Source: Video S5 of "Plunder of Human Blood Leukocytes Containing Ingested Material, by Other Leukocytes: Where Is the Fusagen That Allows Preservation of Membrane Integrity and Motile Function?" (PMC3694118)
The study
The authors use time-lapse phase-contrast videomicroscopy to watch living human blood leukocytes (monocytes and polymorphonuclear leukocytes, PMN, mainly neutrophils) that have been fed zymosan particles, and to see how they and freshly added leukocytes from the same donor behave.

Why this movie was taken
It belongs to the experiments asking whether activated complement is needed for the behaviour of the cells. PMN were given zymosan (standard protocol: 30 min at 37°C), washed, and autologous PMN were added. The medium was 10% autologous serum decomplemented by heating (56°C, 30 min). The cells are on glass in a sealed preparation on a 33°C stage, filmed with a 40× objective. There is no fluorescent marker; zymosan appears as round, 3–4 µm particles with punctate black centres. Single panel. The clock at top left gives time of day, from 13:51:18 to 15:13:13 (about 82 min); the paper gives video speed as about 15× real time. No scale bar is visible.

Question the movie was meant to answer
When complement has been inactivated, how do a zymosan-loaded PMN and other PMN behave towards each other, and what becomes of the cells and particles over time?

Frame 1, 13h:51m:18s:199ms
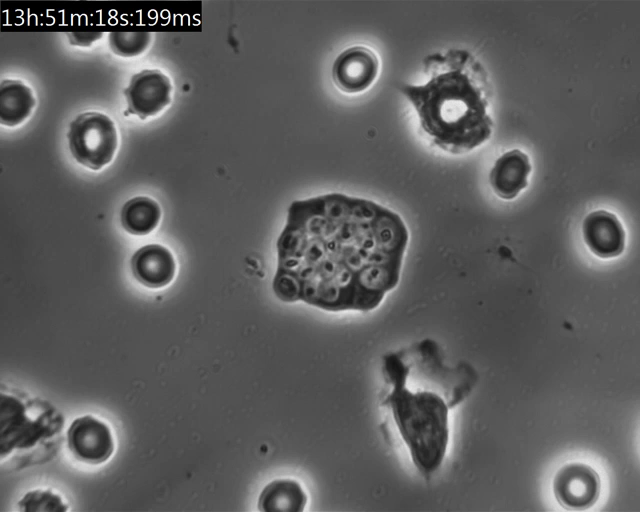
A neutrophil gorged on zymosan lies among red cells, a few other leukocytes and small dark bodies that are probably platelets. Neutrophils normally crawl by pushing out an actin-rich lamella and pulling in a narrow tail, steering up gradients of attractants such as C5a, LTB4 and IL-8. They engulf yeast wall through receptors such as dectin-1 and CR3, the latter helped by complement fragments on the particle. Heating serum to 56°C disables heat-labile complement components, so new C5a and C3 opsonin from the medium should be largely absent. The movie therefore tests whether neutrophils can still find a loaded cell and deal with its cargo.

At the start the loaded cell is intact and firmly spread, two to three red-cell diameters across, with many dark-centred particles packed in its interior, several in clear vacuoles. Its cytoplasm is squeezed into a dark rim and corners, and it shows no obvious front or tail, perhaps because the cargo hinders polarization. The leukocyte below it is polarized, with ruffled lamellae facing the loaded cell and a tapered rear pointing away; a thicker, ruffled one sits above and to one side. Neither touches the loaded cell, and one frame cannot show whether either is being attracted. Some red cells are crenated, common on glass.

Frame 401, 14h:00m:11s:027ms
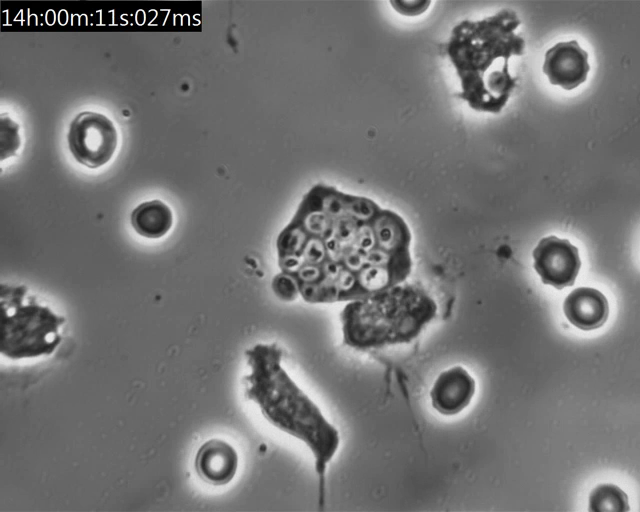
Even in heated serum, a neutrophil can home to the loaded cell. The polarized cell below it extended its lamella across the gap, moved about two red-cell diameters in three minutes, then stayed against its lower edge. There it lost its elongated crawling shape, pushed small lamellae along the neighbour's flank and left thin retraction fibres where its rear still clung to the glass. This directed approach and arrest suggest an attractant other than newly made C5a, perhaps LTB4 or IL-8 from the loaded cell: in other work, held neutrophils stopped reaching toward bare zymosan once serum had been heated to 52°C or more [PMC3551912]. One arrival could still be chance.

A second neutrophil came from the same side and nearly reached the pair, but then swung its front away, trailing a long tail, so any attraction is not compelling every cell. The upper leukocyte, with a body in a clear vacuole, did not approach.

The loaded cell remains intact. Far from the arrival it pushed out a dark corner at about 13:56 and has held it for four minutes, so its cortex is active but it has not moved off. Clearer spaces around its particles suggest swelling phagosomes, though flattening could look similar.

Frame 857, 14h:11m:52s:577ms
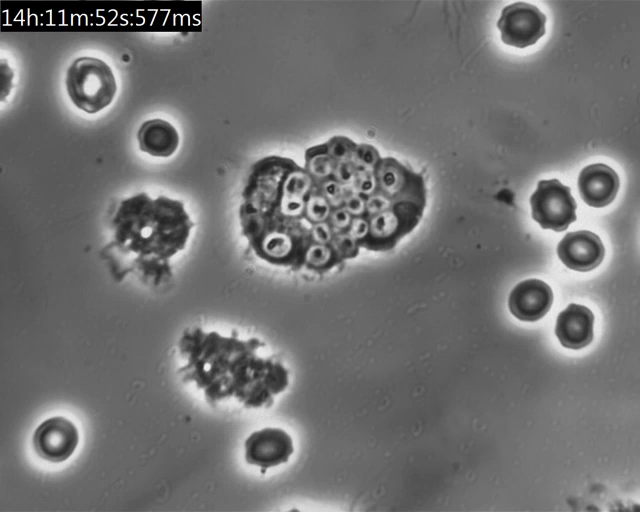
The first arrival now clings to the loaded cell and appears to be taking over part of its cargo. Between about 14:02 and 14:04 it reached a thin process along the lower left flank and wrapped a particle that bulged from the donor's corner; within about half a minute that particle's dark surround turned into a wide clear halo. Several more then lay in clearer spaces at the shared border, and by 14:11 one large vacuole with its particle sits well inside the newcomer's body. This suggests particles pass between living cells. None is seen free in the medium, so the newcomer probably takes them directly across the contact, perhaps with some donor membrane, as when zebrafish neutrophils hand phagosomes to macrophages [PMC6746390]; release and immediate phagocytosis, perhaps via dectin-1, is the alternative. Overlap of the two cells could mimic some of this.

The loaded cell has not obviously burst: dense cytoplasm persists on its far side, though particles now bulge along its upper margin.

The second neutrophil's turn away was temporary. It turned back and pressed up against the newcomer's underside around 14:03:50, then withdrew and came back without settling. Others entered from the left and below, and one stands about a red-cell diameter from the pair, so attraction without fresh complement seems real but weak or short-lived.

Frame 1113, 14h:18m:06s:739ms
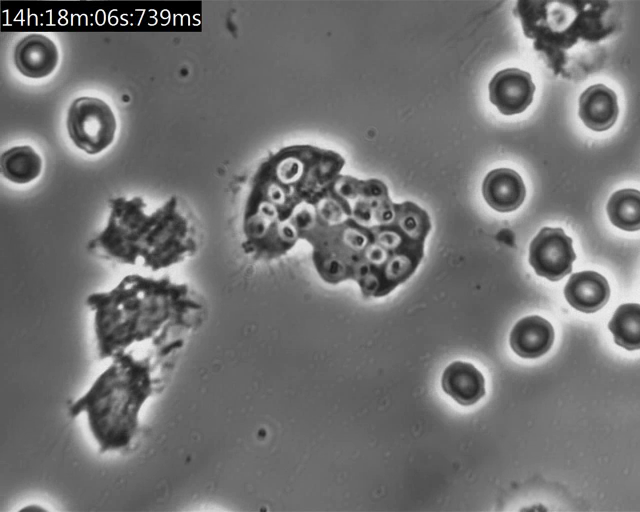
The newcomer is now pulling away with a share of the cargo, which strengthens the case for particle transfer. From about 14:14 a cleft opened between the two cells from below and deepened through 14:17, while the newcomer pushed a ruffled front upward, away from the cleft. By 14:18 its dark body holds several particles in separate clear vacuoles, against one obvious one at 14:11, and fine retraction fibres trail from its lower margin. Actin-driven protrusion and rear contraction probably provide the pull. The cells remain broadly joined, so this is not yet separation, and the moment of uptake is still unresolved.

The donor keeps roughly a dozen particles around a smooth, grey central area with few visible granules, perhaps because degranulation into phagosomes has depleted them. It has not visibly burst.

Recruitment stays weak: one neutrophil came almost against the newcomer around 14:14–14:15, then backed off, and three now cluster nearby without joining.

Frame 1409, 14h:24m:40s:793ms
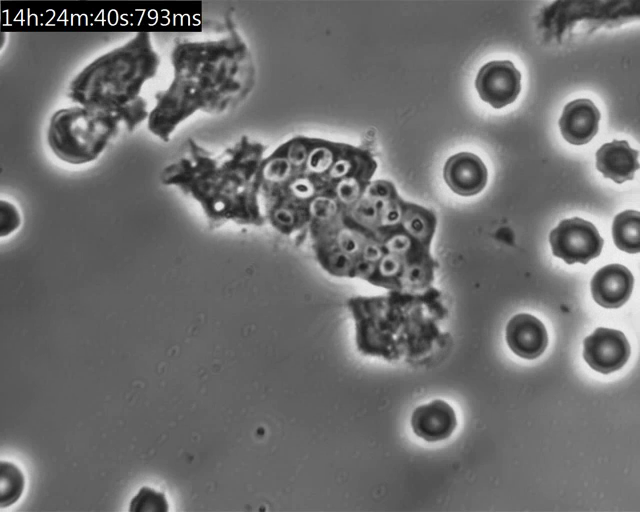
Recruitment has strengthened: two more neutrophils now touch the loaded pair. One crossed the gap and met the first newcomer by about 14:19:30, slid down its flank, spread thinly into the cleft around 14:23, then drew back to the outer side. Another reached the donor's lower edge by 14:22 and remains against it. A third came close enough to touch that first visitor, then turned away. Without fresh complement, the loaded cells probably release a short-range attractant such as LTB4, which neutrophils elsewhere relay to one another [PMC9038224].

The visitors stay ruffled and mobile, and neither shows clear zymosan vacuoles, so they appear to probe by adhesion without taking cargo. That suggests the particles are still enclosed and out of reach.

The newcomer has not got away, but it is still gaining cargo. Between about 14:19:30 and 14:20:40 a haloed particle that sat at the head of the cleft slid across into the newcomer's dark cytoplasm, bringing its clear count from five to six, and two more now lie at the shared border. The particle moved within continuous cytoplasm without appearing outside either cell, so transfer looks piecemeal and goes through the joined region. The cleft has largely closed and the two cells remain broadly joined. Neither has visibly burst.

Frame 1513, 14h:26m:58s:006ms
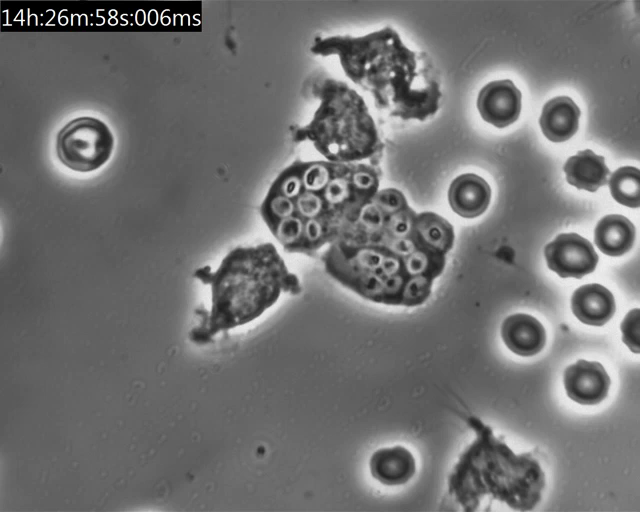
Probing by the visiting neutrophils is proving reversible, and the first newcomer has resumed pulling away from the donor. The visitor below the donor let go by about 14:25, put its front on the far side and crawled several red-cell diameters away, trailing retraction fibres from a tail that points back at the pair. Meanwhile the other visitor slid from the newcomer's flank onto its upper margin, and a second neutrophil briefly pressed against it from outside. Another freed itself from a rounded body, probably a red cell, turned, and reached the newcomer's lower edge around 14:26:40 before rounding up beside it. Attraction therefore still works without fresh complement, but contact alone does not hold a cell; loss of sensitivity to a saturating attractant could explain the departure.

The cleft has reopened from below. The two particles that lay at the shared border at 14:24:40 were on the newcomer's side by about 14:25:45, so the more compact newcomer now holds eight: pulling away and taking cargo go together. A granular bridge still joins it to the donor. No visitor has visibly gained zymosan, and neither loaded cell has visibly burst.

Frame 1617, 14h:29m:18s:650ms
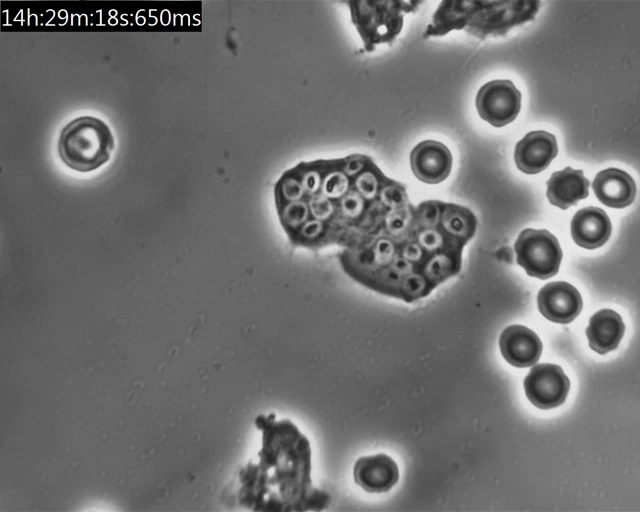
All the attached visitors have now let go, leaving the loaded pair alone, so complement-independent attraction here brings neutrophils in without keeping them. The lower one freed itself within about 20 seconds, rounded up a few red-cell diameters away by 14:27:44, then kept crawling away. The one on the newcomer's upper margin detached by 14:27:44. Its companion briefly pushed a front down toward the donor, then turned back, and the two left close together. Such a near-synchronous exit suggests a fading or desensitizing attractant rather than individual wandering. None carries obvious zymosan.

The main event is between the loaded cells: cargo is visibly passing across. Three particles that lay on the donor's side at 14:26:58 shift one after another toward the newcomer along the upper margin, keeping their halos and never appearing outside the cells. The first is inside the newcomer by about 14:28, the second by 14:29, and the third, with a sharp double-ringed core, now sits in the granular bridge. The upper notch that marked the border has re-formed beyond the first two. This looks like direct transfer through a joined region, though phase contrast cannot show whether membranes between the cells are open, or merely closely overlapped. The lower cleft and granular bridge persist. The donor briefly extended a dark corner around 14:28:50, so it still looks alive.

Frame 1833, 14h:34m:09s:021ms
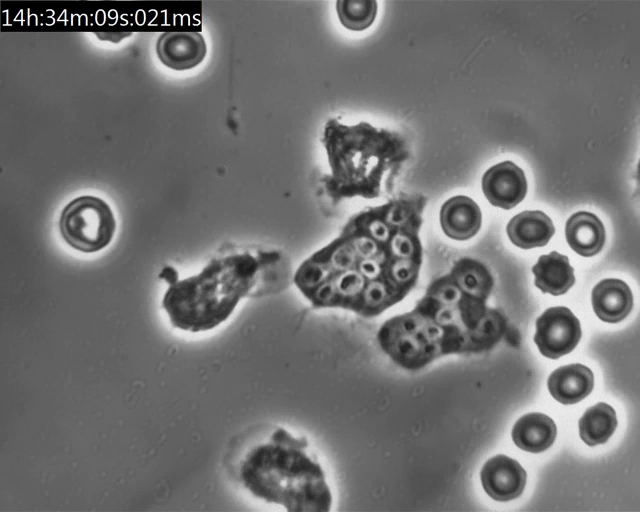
The loaded pair has separated into two intact, cargo-bearing cells, which argues against the full fusion I had allowed for. The upper cleft reopened by 14:30:53 beyond the particles that had crossed, and the newcomer then shifted its ruffled margin upward, leaving retraction fibres behind. This narrowed the granular bridge until it parted at about 14:33:40, probably through actin-driven protrusion and myosin contraction. The newcomer left with all three particles seen crossing from the donor's side, raising its load from eight to about eleven; the donor keeps about nine. Together they hold about the twenty the donor carried at the start, so the cargo was divided with little or no loss, and some of it was handed over through the bridge. The donor stays spread and changes shape, drawing into lobes and touching a dark body, probably a platelet, so giving up cargo did not require it to burst.

Neutrophils are also returning. One crawled in past the rounded body to one side, probably a red cell, and turned its lamella almost onto the newcomer, while another came down against its upper margin. The attractant had therefore not simply faded, as I suggested; intermittent release or recovery from desensitization fits better.

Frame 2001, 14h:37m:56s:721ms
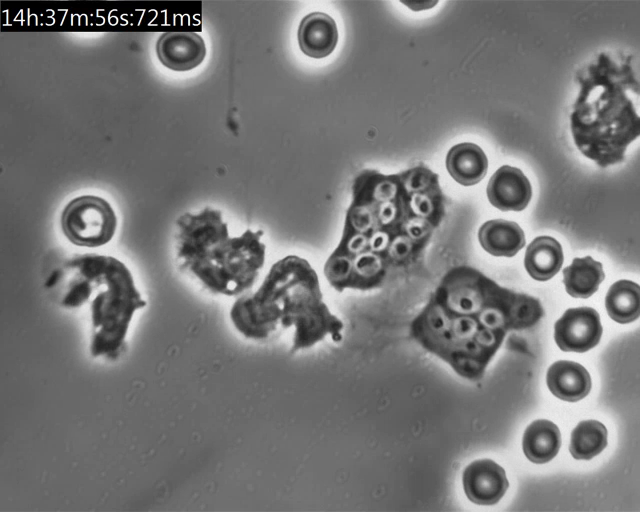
The newcomer now crawls off with its cargo, so a heavy zymosan load slows a neutrophil without abolishing polarity. From about 14:36 it pushes a ruffled lamella upward, away from the donor, and narrows to a blunt tail on the opposite side. It shifts only about one red-cell diameter in nearly four minutes, whereas an unloaded neighbour covered about two in 40 seconds. The newcomer keeps about eleven particles and the donor about nine, so the partition is holding now that a clear gap divides them.

The donor draws its long side lobe inward, leaving retraction fibres, and becomes compact with its particles gathered centrally. One phagosome looks wider, perhaps through swelling, but the cell has not burst.

Attraction persists but is still reversible. The upper visitor let go by 14:35:25, then came back down. Another entered the gap between the loaded cells by 14:36:41, then slid round to the newcomer's tail, where the two visitors now meet. Neither has visibly taken zymosan.

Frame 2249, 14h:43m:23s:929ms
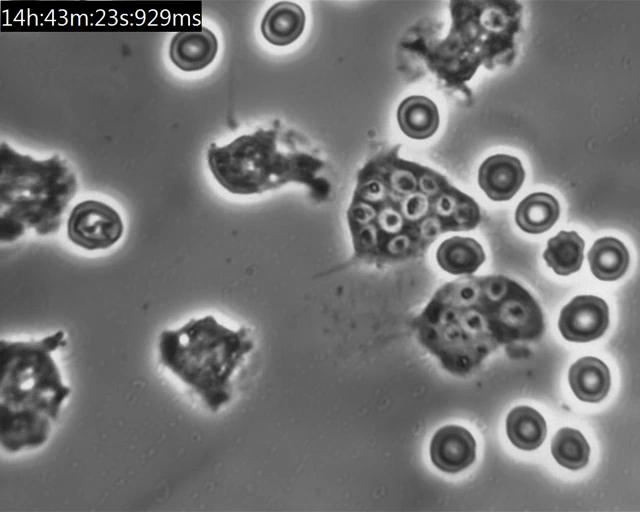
Both visitors left the newcomer's tail within a minute and roamed several red-cell diameters away, one squeezing past a red cell and bending it. Two neutrophils then met beside no loaded cell around 14:41:30 and separated again within a minute, so brief neutrophil contacts are not all driven by cargo. No leukocyte visibly touched the loaded pair in the later part of this interval, though one now approaches the newcomer. Attraction in heated serum thus looks episodic, perhaps because attractant is released in bursts.

The newcomer's crawl, which I described as leaving with its cargo, soon stalled. Its tail retracted and it rounded up by 14:40:36, then it extended a particle-bearing lobe in a new direction, past a red cell, leaving fine retraction fibres. Its cortex can still polarize but does not hold one front for long.

The donor is paler and smoother around its particles, while its side lobe has widened into dense cytoplasm around a large phagosome. This could reflect flattening, degranulation or nuclear swelling. Both loaded cells stay unburst, with roughly unchanged cargo.

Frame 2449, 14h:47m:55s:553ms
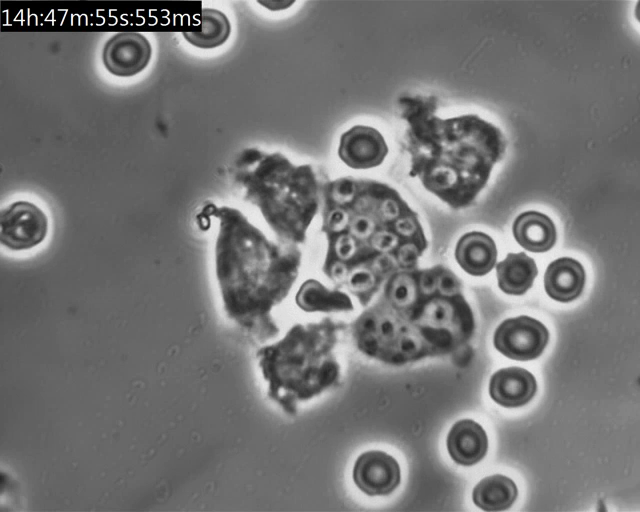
Recruitment has surged again, now drawing in several neutrophils together. Two met beside the loaded cells by 14:44:56 and advanced side by side; one overlapped the newcomer's flank by 14:47:08, then drew back to its edge. A third, with debris stuck to its tail, followed from farther away, and the three now line that side. Such convergence in heated serum fits an attractant relayed between neutrophils, probably LTB4 as in swarming elsewhere [PMC9038224], though the movie cannot identify it. Their crowding, probably by actin-driven pushing, crumples and folds a red cell caught among them.

A leukocyte carrying one haloed, dark-centred body crawled down onto the newcomer by 14:44:10, backed off, reached along its other flank and left by 14:47:55. It already carried that body on arrival, so it did not get it here. It may be the vacuolated leukocyte that kept its distance at the start, but that cell was out of view in between, so its identity is uncertain.

The newcomer withdrew its lobe, then extended toward the donor and met it again, so their separation was reversible. Cargo looks roughly unchanged; no visitor visibly took particles, and neither loaded cell burst.

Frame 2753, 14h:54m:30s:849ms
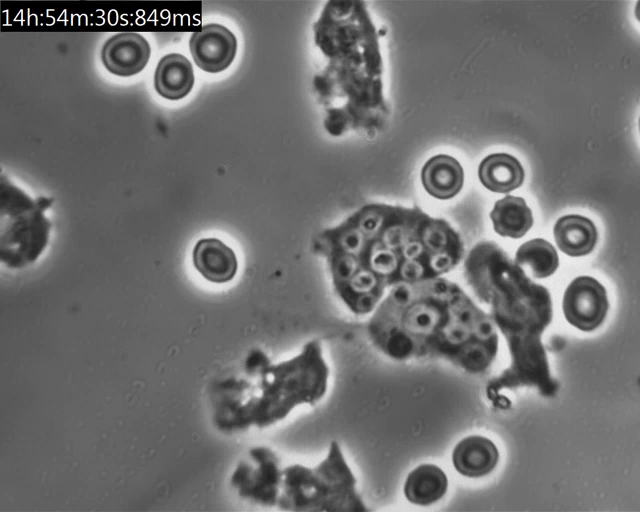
Recruitment is now shifting from the newcomer to the donor. The neutrophils lined up beside the newcomer dispersed: one went up to meet the vacuolated leukocyte, while another pressed over the donor's lower edge around 14:49 and backed off. More arrived from below, and by 14:52-14:53 several were packed in an arc beneath the donor. A minute later the arc had broken up; two neutrophils lie well below, while the one dragging debris slid along the donor's far flank, indenting a red cell. Attractant relay could explain the clustering and desensitization the exit. No visitor has visibly taken zymosan.

The loaded cells remain in contact but keep a distinct border, and the newcomer has drawn its trailing lobe into a compact, dense-rimmed body. The donor looks worse: its cytoplasm is paler and smoother, and a dark mass has rounded up near its lower edge. This might be a condensing nucleus, an early sign of death, or merely a pocket of dense cytoplasm. It still changes shape and has not visibly burst.

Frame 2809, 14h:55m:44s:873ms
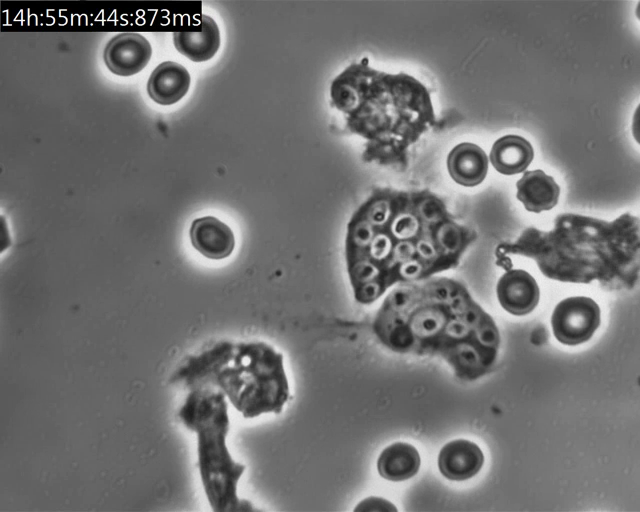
The neutrophil dragging debris shows how a visitor leaves: two fronts compete and the one leading away wins. It first squeezed up along the newcomer's flank, and the red cell it had dented was a smooth disc again by 14:54:58, as expected of an elastic membrane skeleton. It then pushed a second lamella outward between red cells. By 14:55:17 it was crescent-shaped with two fronts, and within 20 seconds the upper one had collapsed and the cell was crawling away, debris still stuck to its tail. Local Rac-driven actin assembly, with Rho-myosin contraction elsewhere, probably settles such contests.

Attraction remains mixed. The two neutrophils below moved farther off and met each other, while the vacuolated leukocyte came down and now points a ruffled lobe at the newcomer across a narrow gap.

The loaded cells keep their border and cargo. The donor trails fine retraction fibres as its margin shifts, and its dark mass persists without shrinking further, so death is not established.

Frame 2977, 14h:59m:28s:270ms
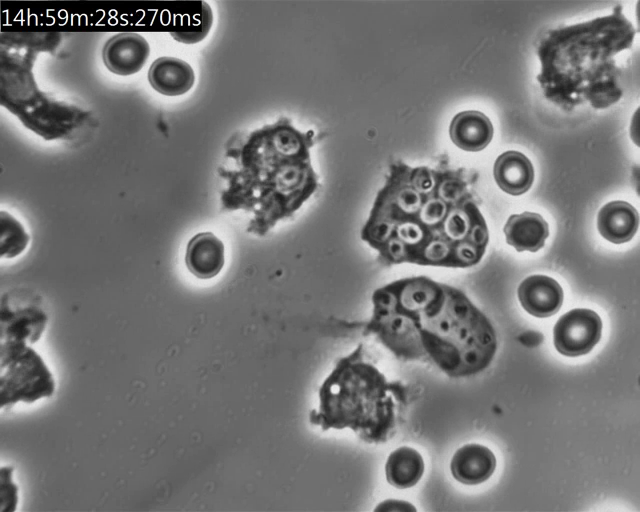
The donor is reorganizing internally while its outline smooths into an oval. Several particles on its outer side have lost their separate clear halos and now appear as small dark dots in one pale, even area, sharply bounded by dense cytoplasm. Phagosomes may have fused or swollen into a larger fluid space, squeezing the cytoplasm into strands; dilution of the cytoplasm as the cell begins to fail could look similar. The dense material shifts and stretches from a rounded mass into a long crescent, so it looks more like displaced cytoplasm than the condensing nucleus I suggested. The donor has not visibly burst.

The newcomer, still ruffling away from the donor, opened a clear gap by about 14:57 and keeps its cargo in distinct vacuoles.

The vacuolated leukocyte laid a ruffled lobe over the newcomer's corner from about 14:56:30, let go within half a minute and retreated. It now shows two particle-like vacuoles, but the newcomer's count stays near eleven after the contact, so a change of focus or cell shape more probably revealed the second than any uptake. A neutrophil from below turned away, reoriented and reached the donor's lower edge around 14:58:50, so attraction still recurs without fresh complement.

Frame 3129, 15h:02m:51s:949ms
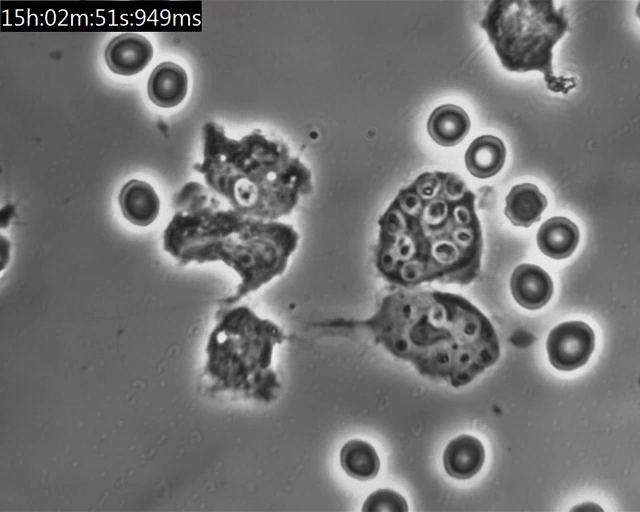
The visiting neutrophils are now engaging each other more than the loaded cells. The donor's visitor slid around to its tapered corner by 15:01:09, where a second neutrophil crawled in and overlapped it by 15:01:46. They separated within half a minute, but the vacuolated leukocyte joined the second, making a short-lived cluster away from the cargo. Each may be following attractant from the others, as LTB4 relay would allow, though chance collision is possible. The debris-dragging neutrophil passed by without joining.

The donor's corner tapers into a long strand that stands out thicker once the visitor moves off. A thinner strand already trailed from this corner before the visitor reached it, so it is probably an adherent tail under the donor's own tension rather than a tether the visitor drew out, although the visitor may have pulled on it.

Inside the donor, particles regained halos by 15:01:09, then scattered through pale cytoplasm around a shifting dense patch. The bounded pale area did not last, which weakens my fused-phagosome idea; dilution of the cytoplasm fits better. The donor has not visibly burst. The newcomer has rounded against it, cargo still in distinct vacuoles.

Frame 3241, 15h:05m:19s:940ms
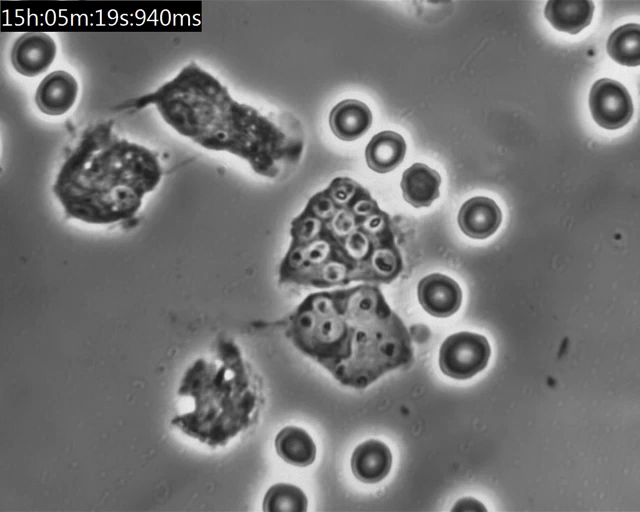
The neutrophils' cluster is dissolving, and each cell goes its own way with its polarity intact. The second neutrophil slid along the vacuolated leukocyte until about 15:04:05, drew out a tail anchored by retraction fibres, then swung its lamella round toward the loaded pair. The vacuolated leukocyte instead reversed and moved away. Such opposite exits suit competing local cues, perhaps relayed LTB4, but could be random turning. The second neutrophil carries a dark-centred, particle-like body throughout, so visitors are not all empty; when and where it got it was not seen.

The donor's first visitor advanced a lamella among the red cells, withdrew it, and now ruffles nearby without touching. The donor's strand thinned and was reduced to a stub, as tension in a failing adherent tail would produce.

Inside the donor, a dense band now divides haloed particles from a smooth, pale region with barely haloed ones. That bounded area was therefore not merely transient, as I implied; fluid-filled phagosomes or a swollen nucleus beneath the particles remain possible. It still changes shape and has not visibly burst, and the newcomer keeps about eleven particles.

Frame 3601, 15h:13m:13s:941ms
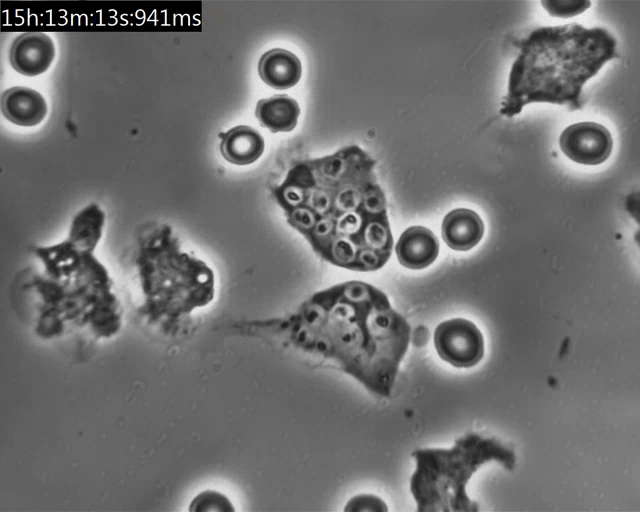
Both loaded cells end the movie separate, unburst and still holding cargo, while neutrophils keep arriving and leaving without complement. One lay flush along the newcomer's flank by 15:06:36, slid on across the donor's flank by 15:07, and another neutrophil crowded in beneath the donor with it until about 15:09. Around 15:10:30 one pressed the newcomer's other side and another the donor's lower edge, but by 15:11:59 both had withdrawn. Attraction, probably by a relayed lipid such as LTB4, is thus repeatable but not holding, and no visitor visibly took particles.

At 15:06:36 the donor pushed a particle-bearing lobe against the newcomer, then drew it back, still apparently holding the particle; counts stay near eleven and nine. A clear gap now divides them, and the newcomer ruffles away from the donor.

The donor's strand was not simply failing, as I suggested: the cell has tapered into a fibre-trailing tail, with small, weakly haloed particles at its base. That polarity implies working actomyosin and argues against imminent death, though its pale cytoplasm still suggests damage. Loss of heat-labile complement therefore did not abolish attraction or cargo sharing.

